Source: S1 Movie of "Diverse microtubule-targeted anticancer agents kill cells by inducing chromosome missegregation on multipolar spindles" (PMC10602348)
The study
The authors treat cultured human cells with low doses of microtubule drugs, alone or with other perturbations, film them for 48 to 72 hours, and test how spindle shape during mitosis relates to chromosome segregation and the fate of daughter cells.

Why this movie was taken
It is one of four example movies used to illustrate how the authors classify divisions, by spindle pole number before anaphase, pole number at anaphase onset, and number of daughter cells. The cells are MCF10A (human breast epithelial line) with doxycycline-inducible Plk4, stably expressing histone H2B-mNeonGreen (green, chromosomes) and mScarlet-tubulin (red, microtubules). The experiment included vehicle, 1 nM paclitaxel or 1 nM vinorelbine, with or without doxycycline; which condition this cell had is not stated. Single panel, live widefield-type imaging with a 40x objective; five z-planes 2 µm apart were taken every 4 to 5 min. No clock or scale bar is visible in the frames supplied, and some frames of the file are repeats.

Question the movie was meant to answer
How many poles does the spindle have through mitosis, and how many daughter cells form?

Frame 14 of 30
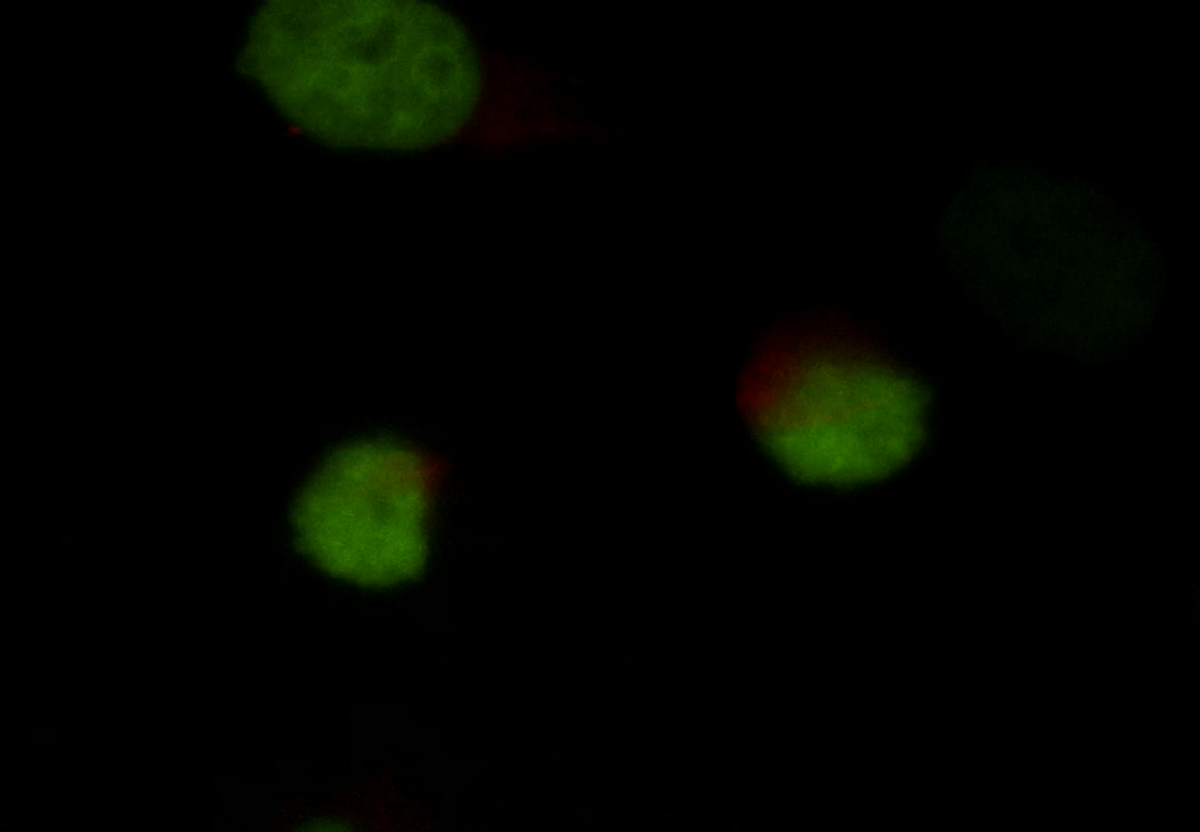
These are MCF10A breast epithelial cells, in which H2B-mNeonGreen reports chromatin and mScarlet-tubulin reports microtubules. Normally, a cell enters mitosis with two centrosomes, which organise a bipolar spindle. Sister kinetochores attach to opposite poles, the checkpoint releases anaphase once all are attached, and cytokinesis yields two daughters. Inducing Plk4 drives centriole overduplication, and low paclitaxel or vinorelbine perturbs microtubule dynamics; either can produce extra poles. Those poles may cluster into two before anaphase or persist and pull chromosomes in three or more directions, so pole number and daughter number are scored separately. This cell's treatment is not stated.

The two compact nuclei belong to sisters just out of mitosis. In the preceding frames their mother built a two-poled spindle, aligned its chromosomes in one plate (frame 7), pulled them into two groups (frame 8) and pinched in two, leaving a tubulin bridge last faintly visible at frame 13. Now, roughly 24 to 30 minutes after anaphase was first seen, the bridge no longer registers and each sister holds its chromatin in one dense mass as it re-forms an interphase nucleus. The boxed sister's tubulin concentrates beside a flattened side of the nucleus, roughly facing its sister and the former bridge. This is probably the region around the centrosome, though centrioles are unlabelled and cannot be counted. The second sister carries a broader tubulin cap, while a larger neighbour shows the clear nucleolar voids of a settled interphase nucleus.

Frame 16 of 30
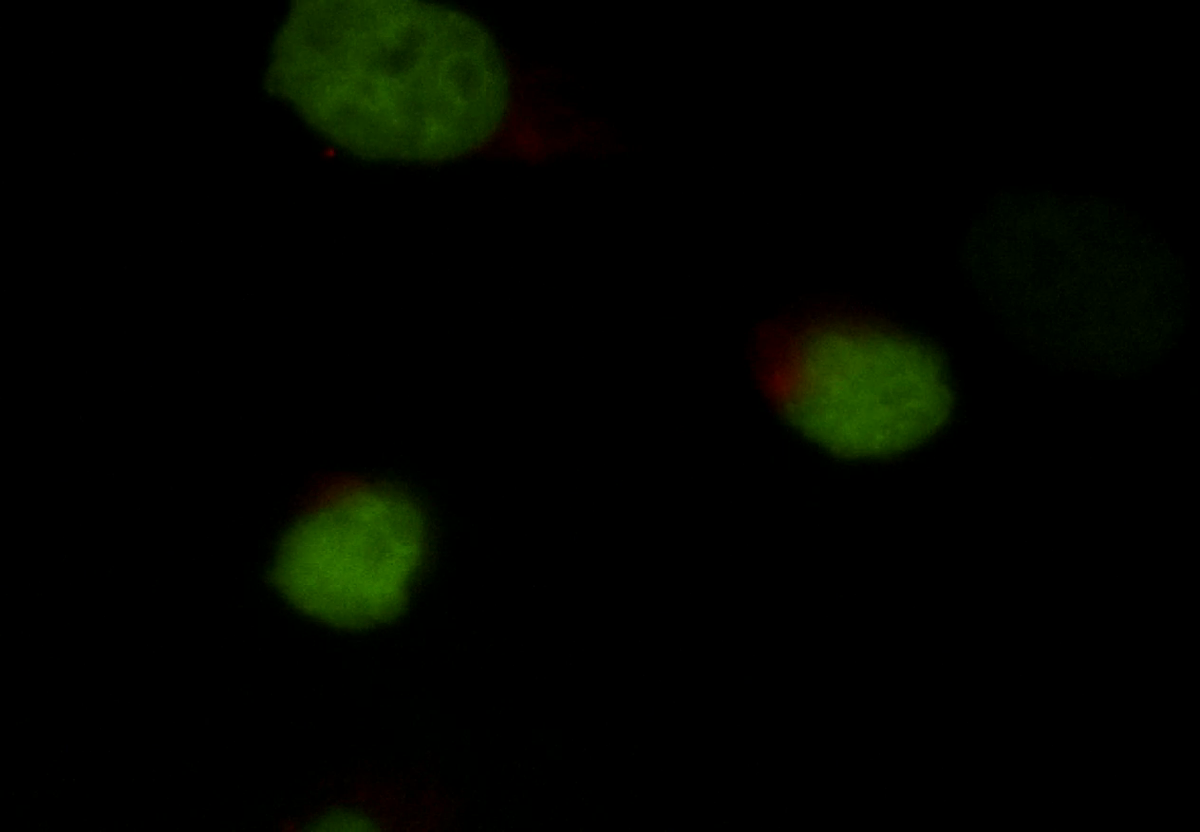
Both sisters keep compact nuclei but are on the move: allowing for the drift shared by their neighbours, they shift away from each other over roughly 8 to 10 minutes. In the boxed cell, the tubulin-rich region swings about 60 degrees around the nucleus, nearly all in the first half, and leaves the side that faced its sister. The nucleus does not turn with it, so the centrosome region, or the microtubules it anchors, probably slid along the nuclear surface. In MCF10A cells with labelled centrioles, centrioles often travel along the re-forming nuclear envelope during cytokinesis, usually toward the bridge and sometimes back (PMC2893098). A return from the former bridge side would fit this swing, but no centriole is labelled here. The second cell's tubulin cap meanwhile narrows toward one end, on the side nearer its sister.

Neither nucleus condenses or expands appreciably, although the H2B signal becomes, if anything, slightly smoother. The sisters are separating before their chromatin has visibly opened out, as expected for cells that have only recently lost the bridge between them.

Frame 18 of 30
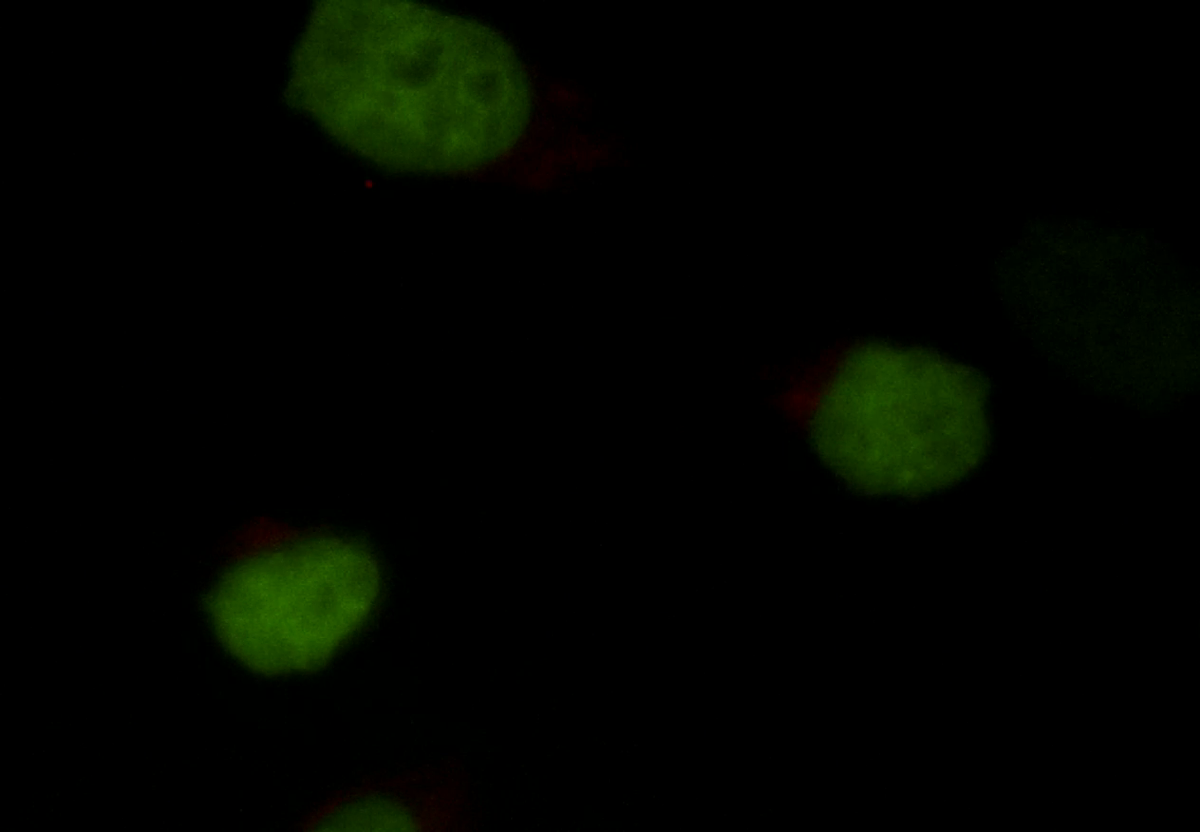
The second sister's nucleus is now opening out as early G1 proceeds. It grows broader and rounder over about 8 to 10 minutes, with an outline roughly a fifth larger, more than half of that gained in the first half, while its H2B signal dims as if the same chromatin were spread over more area. After mitosis, nuclei typically expand as chromatin decondenses, import resumes and the cell flattens; that is probably happening here, although a focus change could contribute. Its perinuclear tubulin also shrinks and fades, as expected if microtubules spread into a flatter cytoplasm.

The boxed cell does most of the moving: after allowing for shared drift, it continues away from its sister, which barely shifts. Its nucleus elongates and a darker, probably nucleolar patch becomes clearer, but it gains much less area than its sister's. Its tubulin-rich region now stays on nearly the same side of the nucleus, so the earlier swing has paused.

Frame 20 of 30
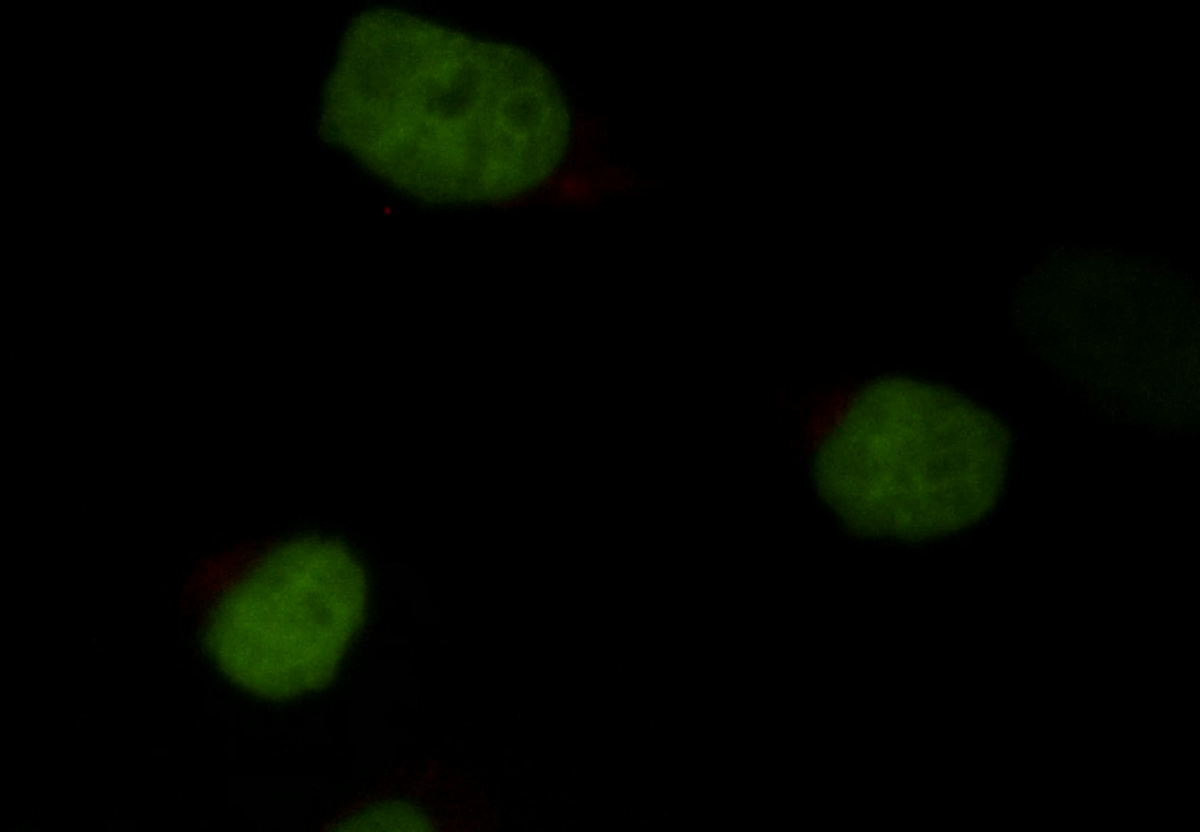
The two sisters continue to spread and separate in early G1 over roughly 8 to 10 minutes. The second cell's nucleus enlarges again, by roughly a tenth to a sixth in outline, and its chromatin becomes dimmer and more textured, as expected if it is still decondensing and flattening. The migrating cell, boxed earlier, keeps a smaller, brighter nucleus. Its summed H2B signal has stayed level since frame 14 and is no lower than its sister's, so a shortage of chromatin does not explain the small outline; slower flattening or decondensation probably does.

The migrating cell's tubulin-rich region resumes its swing, by about 30 degrees, and now lies toward the side to which the cell is moving. This time the nucleus's long axis turns the same way by a similar amount, and its probable nucleolus shifts slightly in that direction. For this interval, that favours nucleus and centrosome region turning together, probably as the cell repolarises, over the centrosome sliding around the nucleus as it seemed to do just after the bridge was lost.

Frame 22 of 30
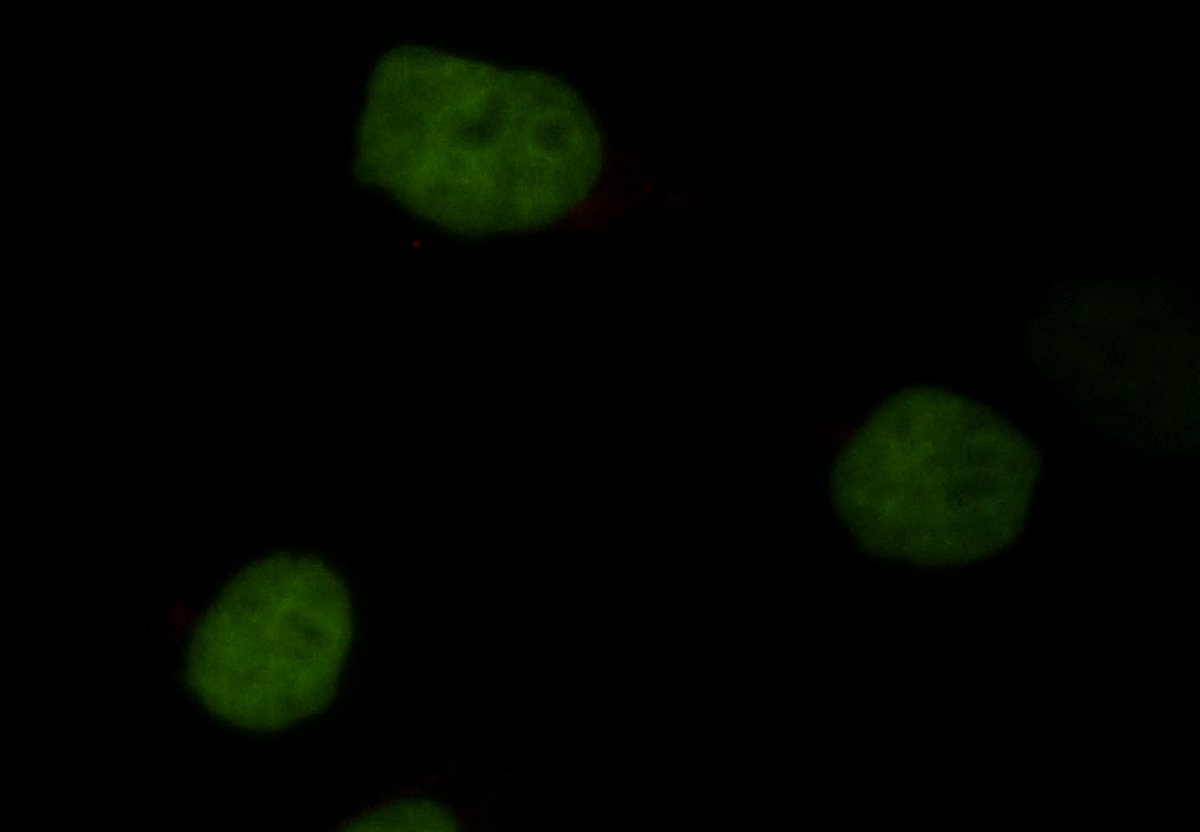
The migrating cell, which had lagged, now opens its nucleus too. Its outline grows by roughly 15 to 20% over about 8 to 10 minutes, most of it in the second half, in a step like the one its sister took around frame 17, while its H2B dims and the probable nucleolus widens. Its summed H2B signal stays level, so the same chromatin is spreading over more area, which supports delayed decondensation and flattening over lower DNA content. The second cell's nucleus expands by another 13 to 18% and its nucleolar voids sharpen. The larger neighbour's nucleus keeps its size, so a field-wide focus change is an unlikely cause, and both sisters are probably passing through the same early G1 programme.

Perinuclear tubulin shrinks to a small patch in the migrating cell, ahead of the nucleus in its direction of travel, and to a faint trace in the second. Microtubules are probably spreading into thinner cytoplasm, but the neighbour's tubulin also dims, so bleaching or focus may contribute.

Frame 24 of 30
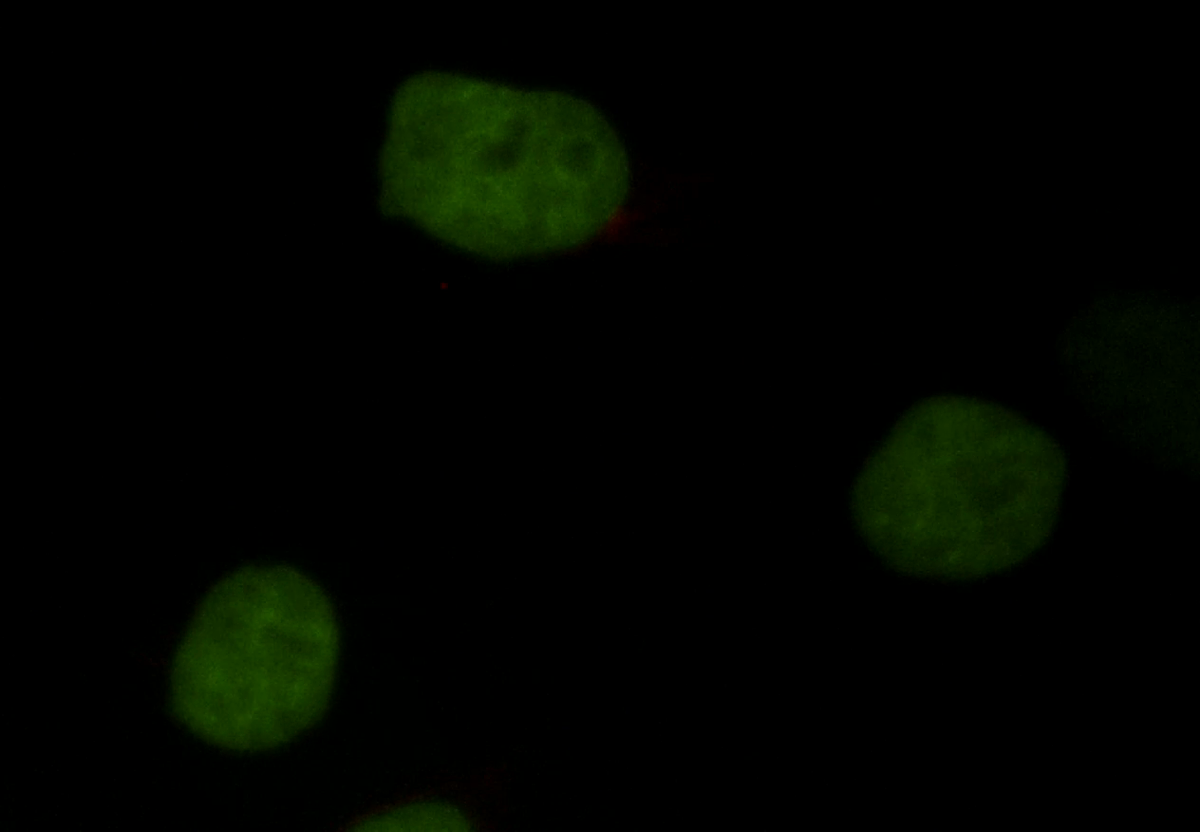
Nuclear expansion is slowing in the second cell while the migrating cell catches up. The second nucleus gains only about 5% in outline over roughly 8 to 10 minutes, well below its previous gain, whereas the migrating nucleus gains nearly a tenth and its H2B dims. Nuclei of early G1 cells typically enlarge quickly while chromatin decondenses and import resumes, then more slowly, so the second cell probably runs somewhat ahead in the same programme. The migrating cell still moves away from it once shared drift is allowed for.

The perinuclear tubulin of both sisters has almost disappeared, mostly in the first half. The larger neighbour's tubulin draws into a tighter focus beside its nucleus, but its total there also continues a decline, to about a third of its level at frame 14. Because that settled interphase cell is losing signal too, bleaching or a slow focus change probably accounts for part of the sisters' loss. They lose proportionally more, as expected if microtubules are also spreading too thinly to register, so the signal's loss does not mean they depolymerised.

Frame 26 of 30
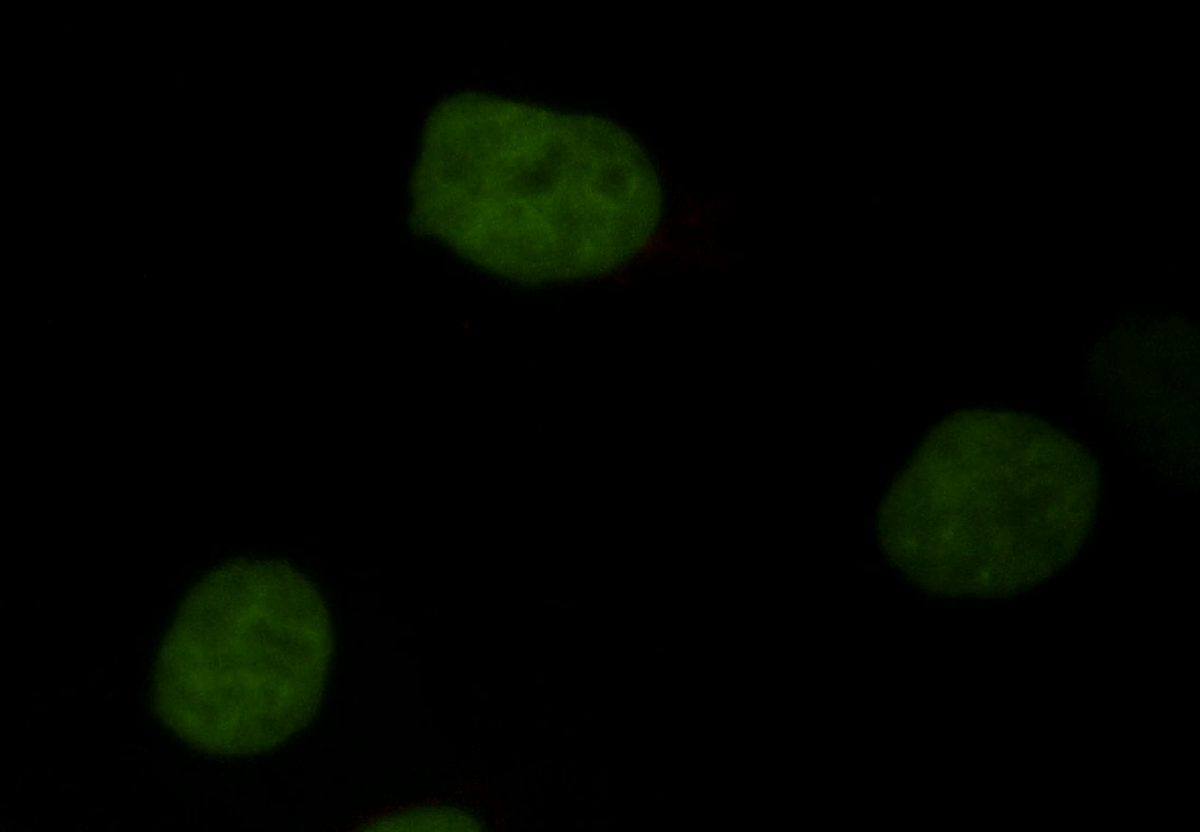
The two sisters continue their early G1 remodelling, with the migrating cell still closing the gap. Over roughly 8 to 10 minutes its nucleus gains about another tenth in outline, and its H2B signal dims and turns streakier around the probable nucleolus, as expected if chromatin domains are separating as the nucleus swells and flattens. The second nucleus gains only about 5% again, so it is probably nearing its interphase size; a few small H2B foci stand out, perhaps compact heterochromatin. The migrating cell moves further away, while the second cell mostly follows the shared drift.

The larger neighbour loses its tight tubulin focus, leaving faint, diffuse signal beside the nucleus, and tubulin at the lowest cell also fades. The total beside the neighbour barely falls in this interval, so its array has probably moved out of focus or loosened rather than disassembled. Bleaching and focus therefore remain partners to spreading in explaining why the sisters' tubulin no longer registers.

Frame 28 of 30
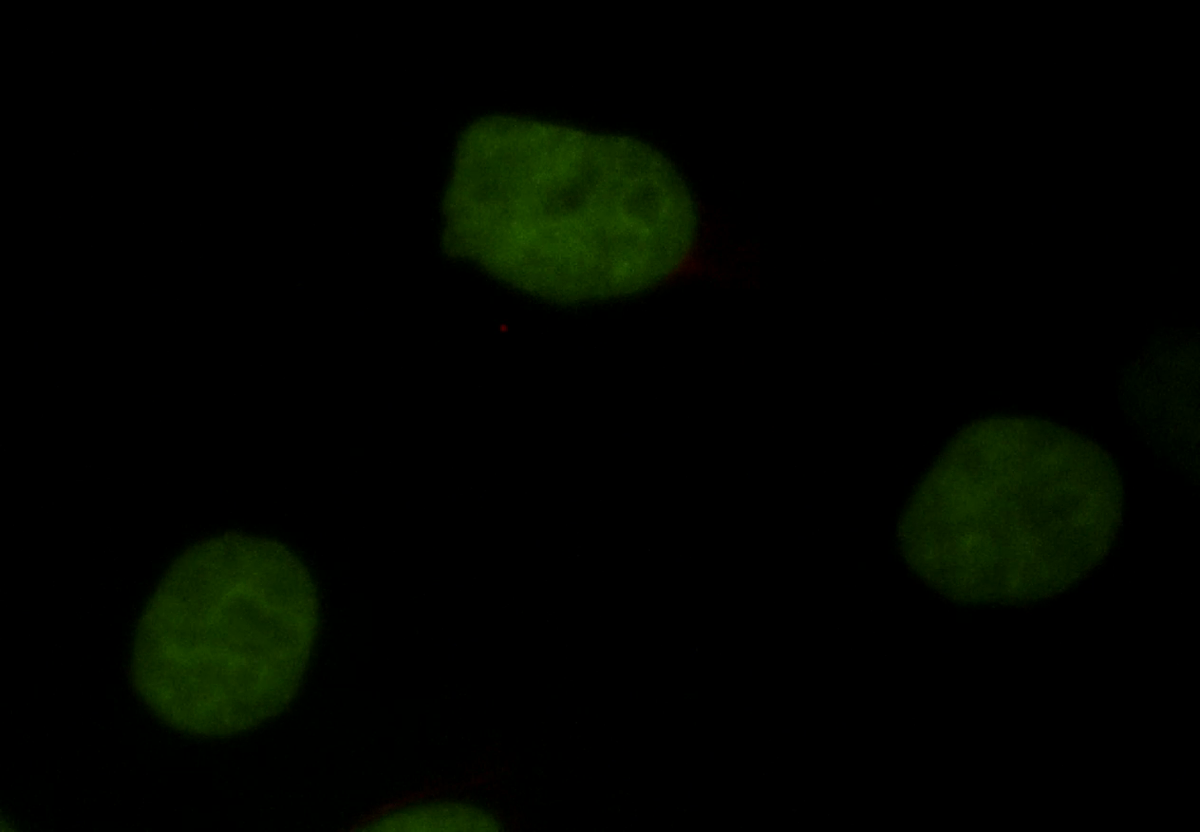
The two sisters are reaching the end of their early G1 expansion. Over roughly 8 to 10 minutes, the second nucleus barely changes in outline, so it has probably neared its interphase size, while the migrating nucleus gains only about 6%, less than before. As that nucleus opens, its probable nucleolus stands out as a larger void edged by a band of H2B, as expected if perinucleolar chromatin stays compact while the rest decondenses. The cell still moves away from the second.

The larger neighbour's tubulin gathers again into a tighter focus beside its nucleus, although the total there is no higher, so a focal shift or rearranged array probably flickers on top of a slow loss by bleaching. The second nucleus's small H2B foci blur meanwhile, which favours a focal shift over heterochromatin dispersing. A tiny tubulin spot near the neighbour brightens. It already lay over that neighbour's nucleus before the mother cell divided, so it is not the midbody of this division; an older midbody remnant or debris is possible. Both sisters remain in interphase.

